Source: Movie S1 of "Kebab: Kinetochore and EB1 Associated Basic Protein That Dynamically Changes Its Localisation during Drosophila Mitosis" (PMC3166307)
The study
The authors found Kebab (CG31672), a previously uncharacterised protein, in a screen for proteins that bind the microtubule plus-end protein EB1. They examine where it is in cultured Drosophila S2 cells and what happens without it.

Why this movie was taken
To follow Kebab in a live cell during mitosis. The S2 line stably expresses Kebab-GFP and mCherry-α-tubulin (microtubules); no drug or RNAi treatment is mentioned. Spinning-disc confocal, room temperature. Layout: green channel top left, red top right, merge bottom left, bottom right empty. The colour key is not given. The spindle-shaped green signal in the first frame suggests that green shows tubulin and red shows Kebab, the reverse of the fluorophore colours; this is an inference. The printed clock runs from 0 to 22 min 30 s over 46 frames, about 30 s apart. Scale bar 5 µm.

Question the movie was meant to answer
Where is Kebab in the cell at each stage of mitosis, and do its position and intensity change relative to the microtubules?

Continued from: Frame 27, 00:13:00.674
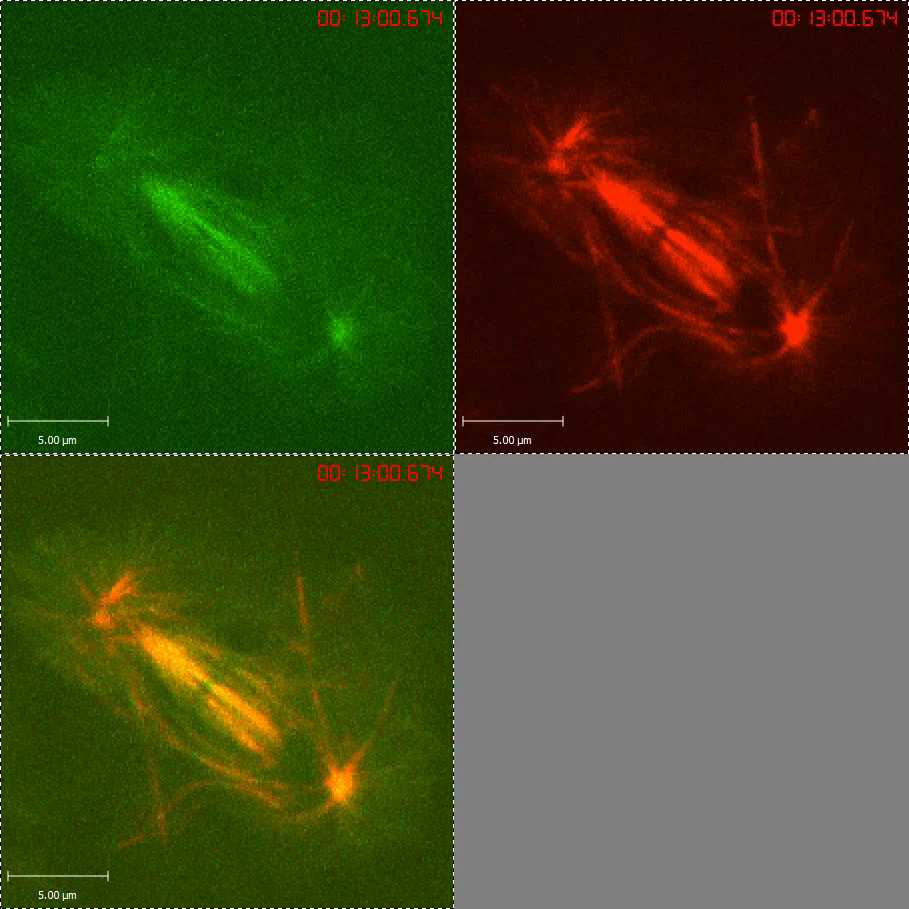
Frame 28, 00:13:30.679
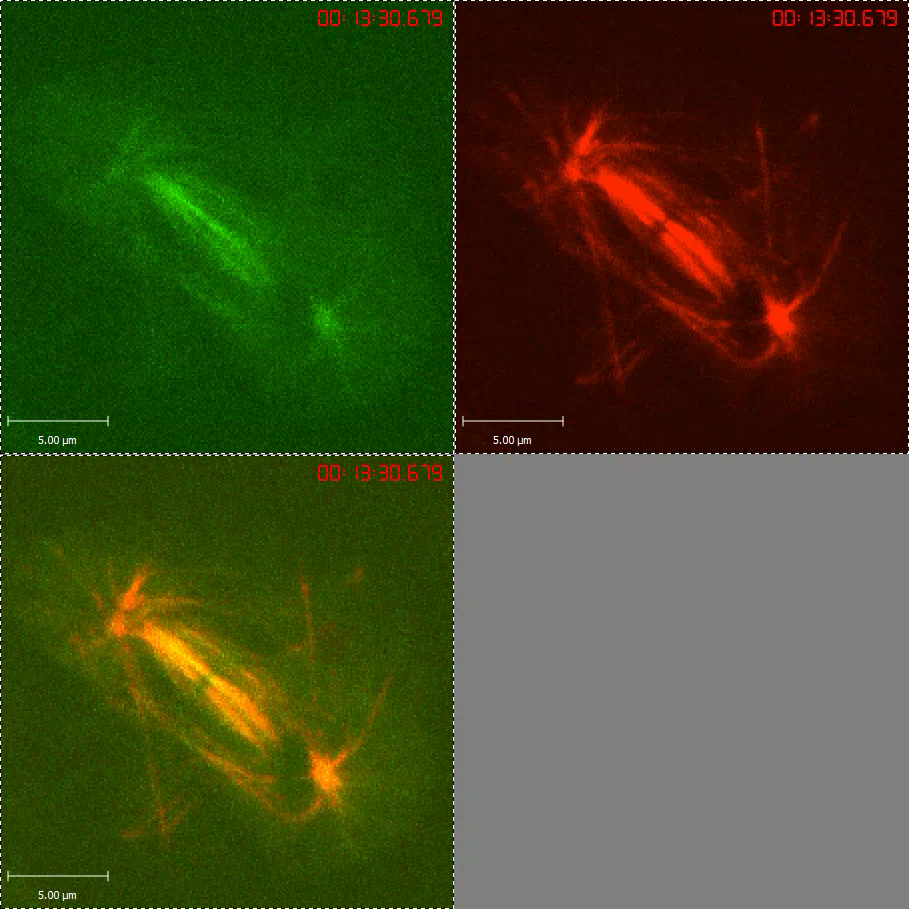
The telophase cell pulls its centrosomes together faster now: their separation drops from about 14.7 to 13.1 µm in 30 s, roughly twice the earlier pace. Both centrosomes move almost equally and stay sharp in Kebab, so tilt no longer explains most of the approach. The cell's ends again stay in place. The central bundle trims only slightly, to just under 9 µm, so the poles are mainly closing in on its ends. One centrosome now lies about 1 µm from the bundle, while a rounded dark zone, probably chromatin, still separates the other by about 3 µm.

Near that second centrosome, a Kebab-decorated fibre hooks around the dark zone toward the peripheral bundles, as a microtubule with anchored ends would bend when its aster moves inward. One long astral fibre keeps its outer part but loses its visible link to the centrosome; release or a move out of focus would look alike. The indented side of the equator lies about 5 µm from the central bundle, and the peripheral bundles there run along the inside of this margin.

Kebab's equatorial notch persists although tubulin crosses it, so exclusion from the overlap tolerates this rapid movement.

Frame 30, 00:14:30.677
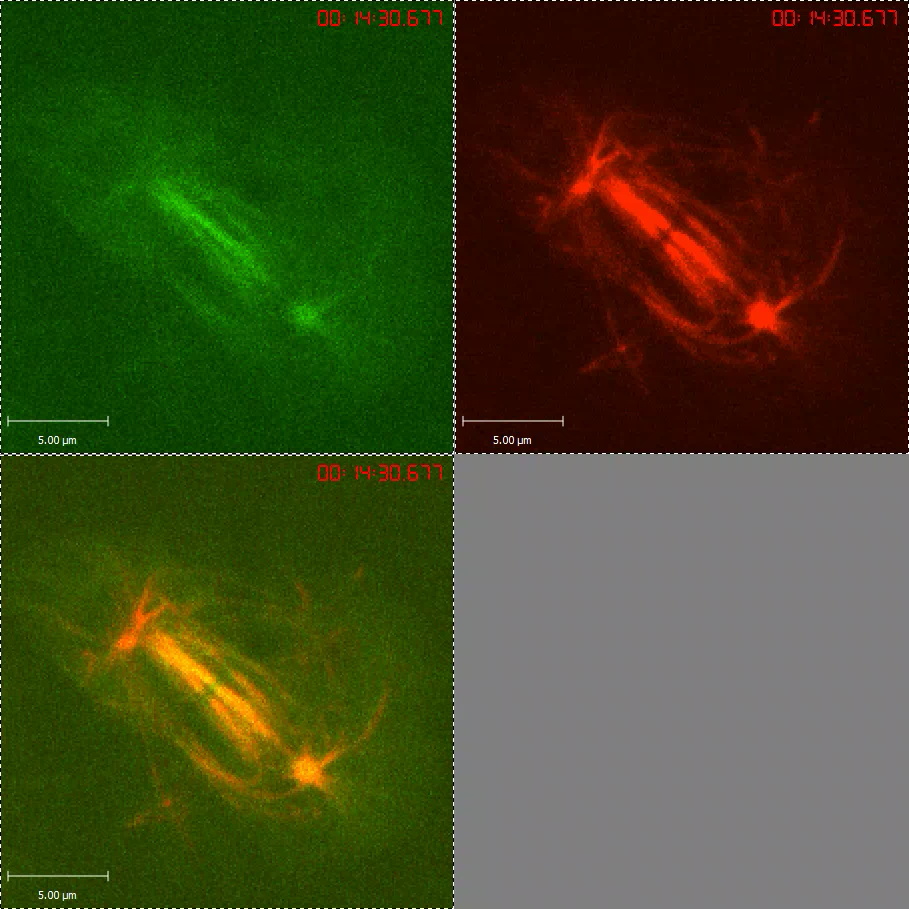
The telophase cell is still bringing its poles together, but more slowly: centrosome separation falls from about 13.1 to 11.9 µm in the first 30 s, then to 11.2 µm. The approaching asters may be meeting resistance from the central bundle, which trims to roughly 8 µm.

The farther centrosome now sits just over 2 µm from the bundle end. Faint Kebab-decorated strands reach toward it where the dark zone lay, so the chromatin has probably shifted aside or out of the optical section. Peripheral microtubules bow into tighter loops around that end, supporting bending by the approaching aster.

Two long astral fibres lose most of their length, leaving short distal pieces. One of these pieces lies beyond the indented equatorial margin, in a region from which most of the cytoplasm has withdrawn, so the furrowing cell may be leaving it behind in a thin sheet. Severing or depolymerisation is also plausible, and loss of focus remains possible. The half-bundle facing the farther centrosome opens into clearer strands in both channels, so lateral bundling seems to be loosening.

Kebab still coats both half-bundles and the centrosomes. Its small equatorial notch persists where tubulin runs through, so exclusion from the overlap continues.

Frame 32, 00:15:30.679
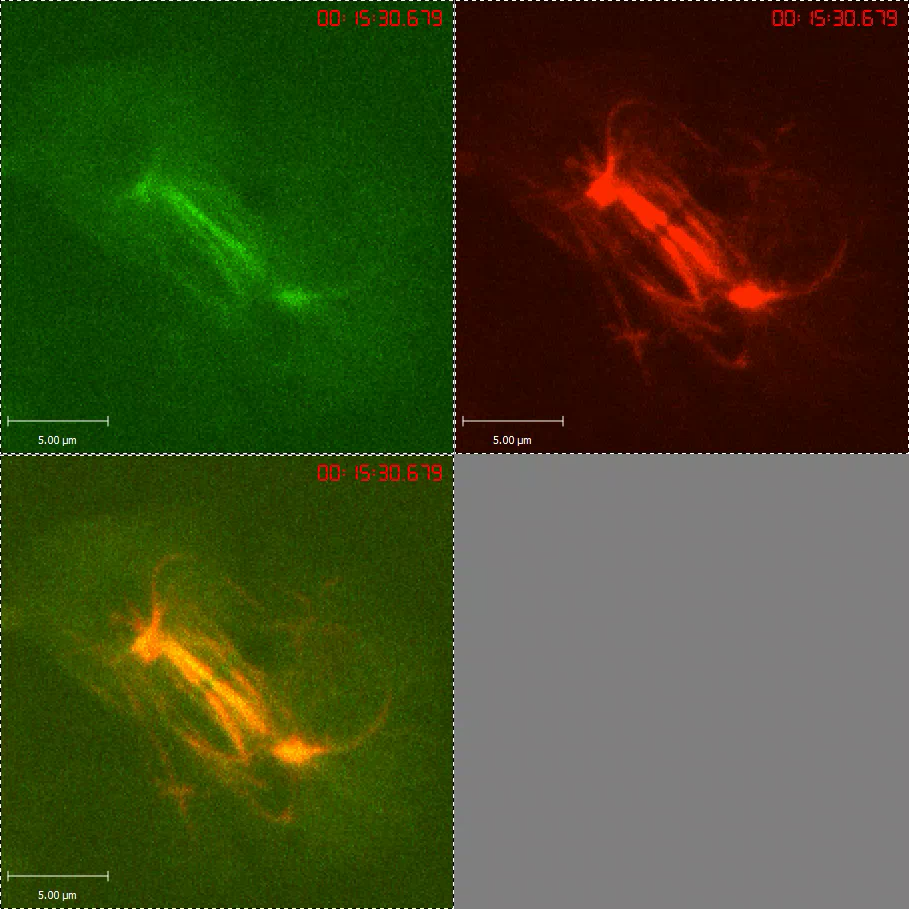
The telophase cell speeds up the inward movement of its poles again: centrosome separation falls from about 11 to 10 µm in the first 30 s, then to 9 µm, so the slowdown was brief. Both centrosomes move, while the cell keeps its length of about 23 µm; each centrosome is now far from its end of the cell. One abuts the central bundle, and the other lies within about 1 µm of it. The first also regains a clear tubulin signal and a brighter Kebab focus, probably as it returns to the optical section.

The long astral fibre behind the second centrosome keeps its tip nearly in place while its base moves inward. It curves rather than pulling taut, so strong outward pulling along it seems unlikely.

The central bundle shortens to a little over 7 µm. In both channels, the half facing this centrosome splays further, one strand angling outward to meet the peripheral bundles. These still run just inside the indented side of the equator, while the opposite margin has not yet pinched in. Kebab coats the splayed strands but still leaves its equatorial notch, so local exclusion survives the splaying.

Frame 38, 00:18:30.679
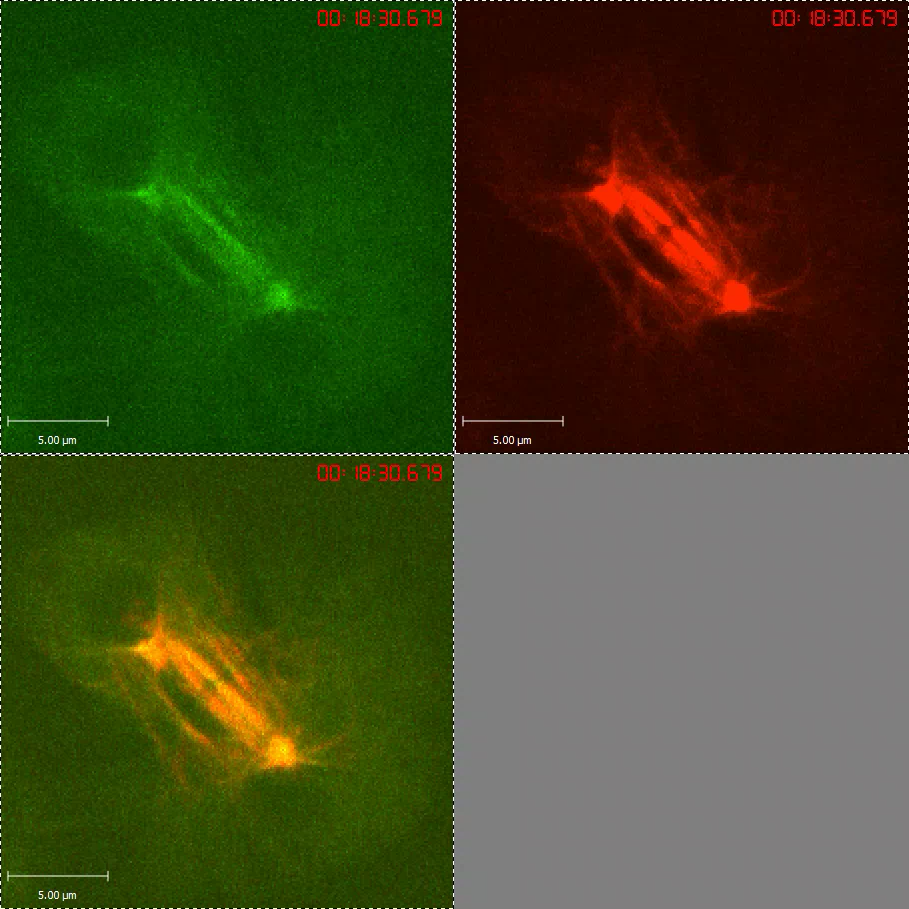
The telophase cell ends its pole approach, partly reverses it, and begins to furrow from its second side. Centrosome separation falls from 9 µm to about 7.2 µm by 16:30, pauses, then rises to roughly 8 µm. At the closest point each centrosome lies about 8 µm inside its end of a cell that is still about 23 µm long. The reversal starts once both centrosomes abut the central bundle, which then appears to lengthen slightly. Resistance from the bundle, renewed outward pulling or a tilt could each explain it. Tubulin fibres now extend from both centrosomes away from the bundle, making pulling plausible.

The equatorial margin that had stayed wide now gains a dark cleft, clear by 18:30, opposite the side that indented earlier. Unbound tubulin shows the waist falling from about 11.5 to 9 µm. Furrowing is one-sided first in some other cells too, such as the C. elegans zygote (PMC12013513).

Peripheral Kebab-decorated fibres form a tight loop near the second centrosome, then open and straighten as the poles separate, supporting bending under compression. The long curved astral fibre gives way to shorter ones.

A rounded zone excluding both proteins now lies beside this centrosome, and another lies beyond the other, probably re-forming nuclei that the centrosomes have slipped past. In mammalian lines, centrioles often travel along the nuclear envelope toward the bridge at this stage (PMC2893098).

Kebab stays on the half-bundles, whose splayed strands regather. Its equatorial gap also persists, so exclusion survives the reversal.

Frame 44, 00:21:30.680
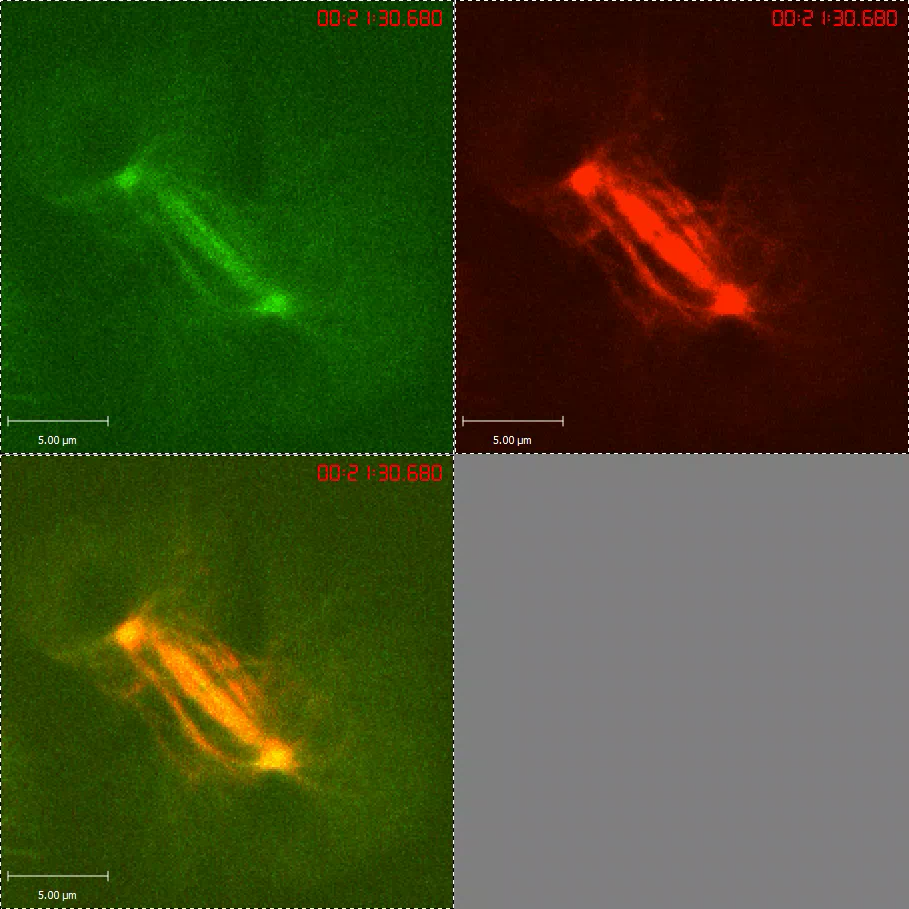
The telophase cell pinches inward from both sides while its poles move apart and its central spindle consolidates. Diffuse tubulin and Kebab outline two lobes, each with a rounded nucleus-like exclusion, joined by a waist that narrows to about 7 µm; most of this comes from the newer cleft, with a smaller advance opposite it. Centrosome separation rises from about 8 to 9.5 µm by 21:00, then levels off. One centrosome makes most of the move, and a small tubulin-poor gap opens between it and the central bundle. The bundle itself lengthens little and the cell's ends barely shift, so outward pulling on that centrosome fits better than renewed sliding.

The half-bundles' splayed strands gather into a compact, tapered bundle. On one side, loose peripheral fibres give way to a thick, bowed Kebab-decorated bundle just inside the furrow margin. Lateral zippering and loss of stray microtubules could produce it, and the ingressing cortex may help to gather them.

Kebab's equatorial notch becomes shallow at 21:00 to 21:30 but does not vanish: small dark spots remain between bright strands, and a break crosses some neighbouring fibres. Strands overlying the gap or near-saturated signal could fill it in; a shorter overlap or loss of a midzone blocker is also possible. Kebab remains strong at both centrosomes.

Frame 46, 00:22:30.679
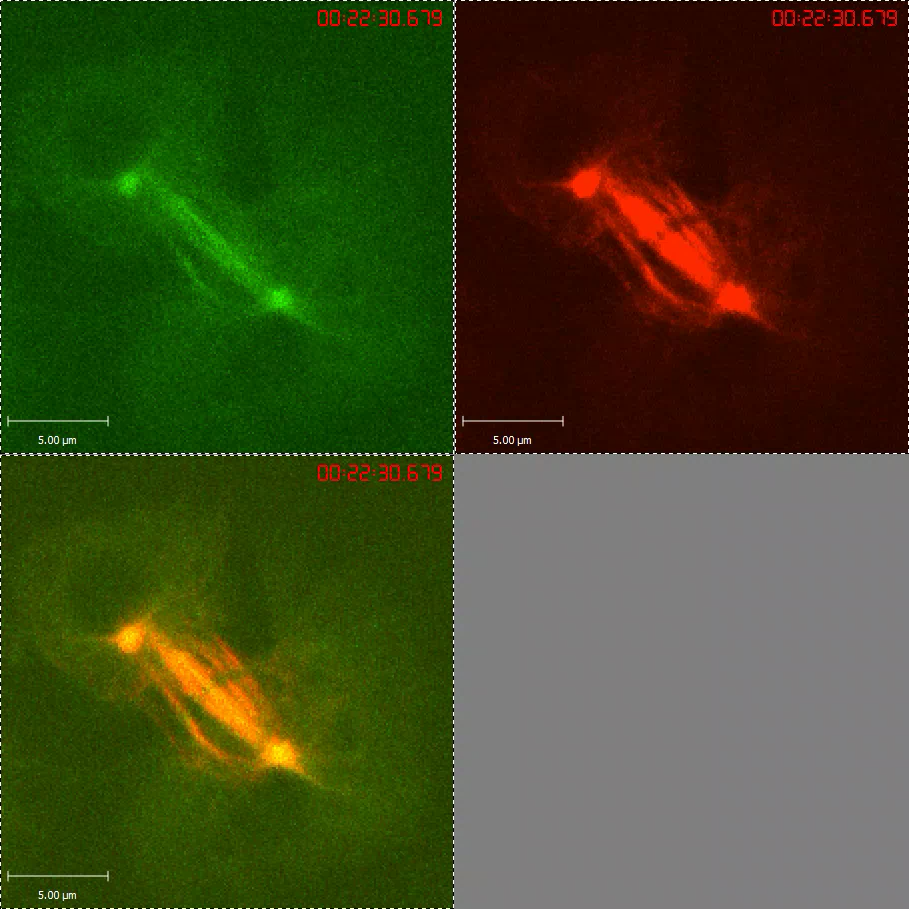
The telophase cell now largely holds its architecture: centrosome separation stays near 9.5 µm as the axis tilts slightly, so the outward movement has stalled. Ingression has slowed too, leaving the daughters joined by a waist about 6 to 7 µm wide, which the central bundle and its flanking strands largely fill. Microtubules from both centrosomes gather into tapered fibres pointing away from the central bundle, and Kebab decorates them. They could anchor the centrosomes or balance pulling forces, but this is a guess. A short hooked fibre near one centrosome is lost, while the thick bowed bundle persists, consistent with selective survival of bundled microtubules.

Kebab's equatorial gap becomes clearer again, first as small dark spots and then as a notch on one side of the bundle, in line with a dark break across neighbouring fibres. Bright overlying strands probably hid part of it earlier. Tubulin still crosses the central bundle there, so exclusion from aligned antiparallel overlaps remains plausible.

As the movie ends, Kebab remains concentrated on centrosomes and microtubules, having been mostly cytoplasmic in metaphase. The furrow is incomplete and the central bundle is still intact, so neither complete ingression nor abscission has been captured.

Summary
Mitotic exit turns this S2 cell's chromosome-separating spindle into a central microtubule bundle between two asters, as Kebab moves from cytoplasm to structures and the cell begins to cleave. Channel identities are inferred. In metaphase (0 to about 3 min), tubulin forms a bipolar spindle around a dark chromosome plate, while Kebab is dispersed, with a broad haze over the spindle. The plate splits at about 4 min. Presumed kinetochore fibres shorten, and the centrosomes separate from about 11.5 to 19 µm by 8 to 9 min. Kebab brightens in clusters leading the chromatin, appears at the centrosomes by 5:30, then coats interpolar and astral microtubules by 7 to 8 min. From 9 min the central spindle compacts and Kebab intensifies on both halves, leaving an equatorial gap. Centrosome separation falls to about 7.2 µm at 16:30, then recovers to about 9.5 µm by 21:00, while the cell stays 23 to 24 µm long. Diffuse tubulin and Kebab reveal furrowing: one side of the equator draws in from about 9 to 10 min, the other gains a cleft from about 18 min, and the waist narrows to about 6 to 7 µm. Abscission is not captured. Falling Cdk1 activity probably drives Kebab's redistribution, but this is untested.

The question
The movie answers this partly: position and timing are clear, mechanism and some identities are not. Kebab is cytoplasmic at 0:00, enriched around the spindle without marking its fibres. Possible dots flank the plate at 3:00, and by 5:30 two clear clusters separate with the chromatin while faint foci appear at the centrosomes. Without a marker, calling the clusters kinetochores is an inference. At 8:00 Kebab marks these clusters, both centrosomes and microtubules. At 11:30 it strongly coats both central-spindle halves and the asters, avoiding the equator, and this distribution largely persists to 22:30. Its rise against dimming kinetochore-fibre tubulin argues against bleed-through. Total Kebab signal is nearly constant as the redistribution begins, so existing protein probably relocates. This is one cell expressing tagged protein, and Kebab signal on the brightest structures is clipped from about 9 min, so later intensity changes there cannot be read.

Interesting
1. Kebab avoids the equator although tubulin crosses it. At 8:00 tubulin dips almost as much, but at 9:00 Kebab falls to about a third of its level on the flanks and tubulin only to about 60%. The gap narrows from about 1.6 to 0.7 µm and becomes shallow without vanishing. Overlap crosslinkers may exclude Kebab, or its binding may depend on microtubule polarity. I am fairly sure of the gap, less so of its cause. Co-image Kebab with the midzone protein Feo (PRC1; PMC1894651), then deplete Feo.

2. Recruitment looks stepwise: presumed kinetochores, centrosomes, then microtubules. Kebab may have separate docking sites unlocked at different stages of mitotic exit. I am moderately sure of the order. Add a kinetochore marker such as Cid, image faster, inhibit Cdk1, and test EB1-binding and phosphosite mutants.

3. The centrosomes leave the poles of a cell that keeps its length, abut the central bundle and then partly retreat, while furrowing starts on one side. This suggests a changing balance of cortical pulling and bundle resistance, and the furrow may gather the peripheral fibres. I am fairly sure of the movements but unsure of the forces, since tilt contributes. Use 3D imaging with membrane and centriole markers, laser-cut the bundle or asters, and compare cells without Kebab-GFP, because overexpression might stabilise bundles.

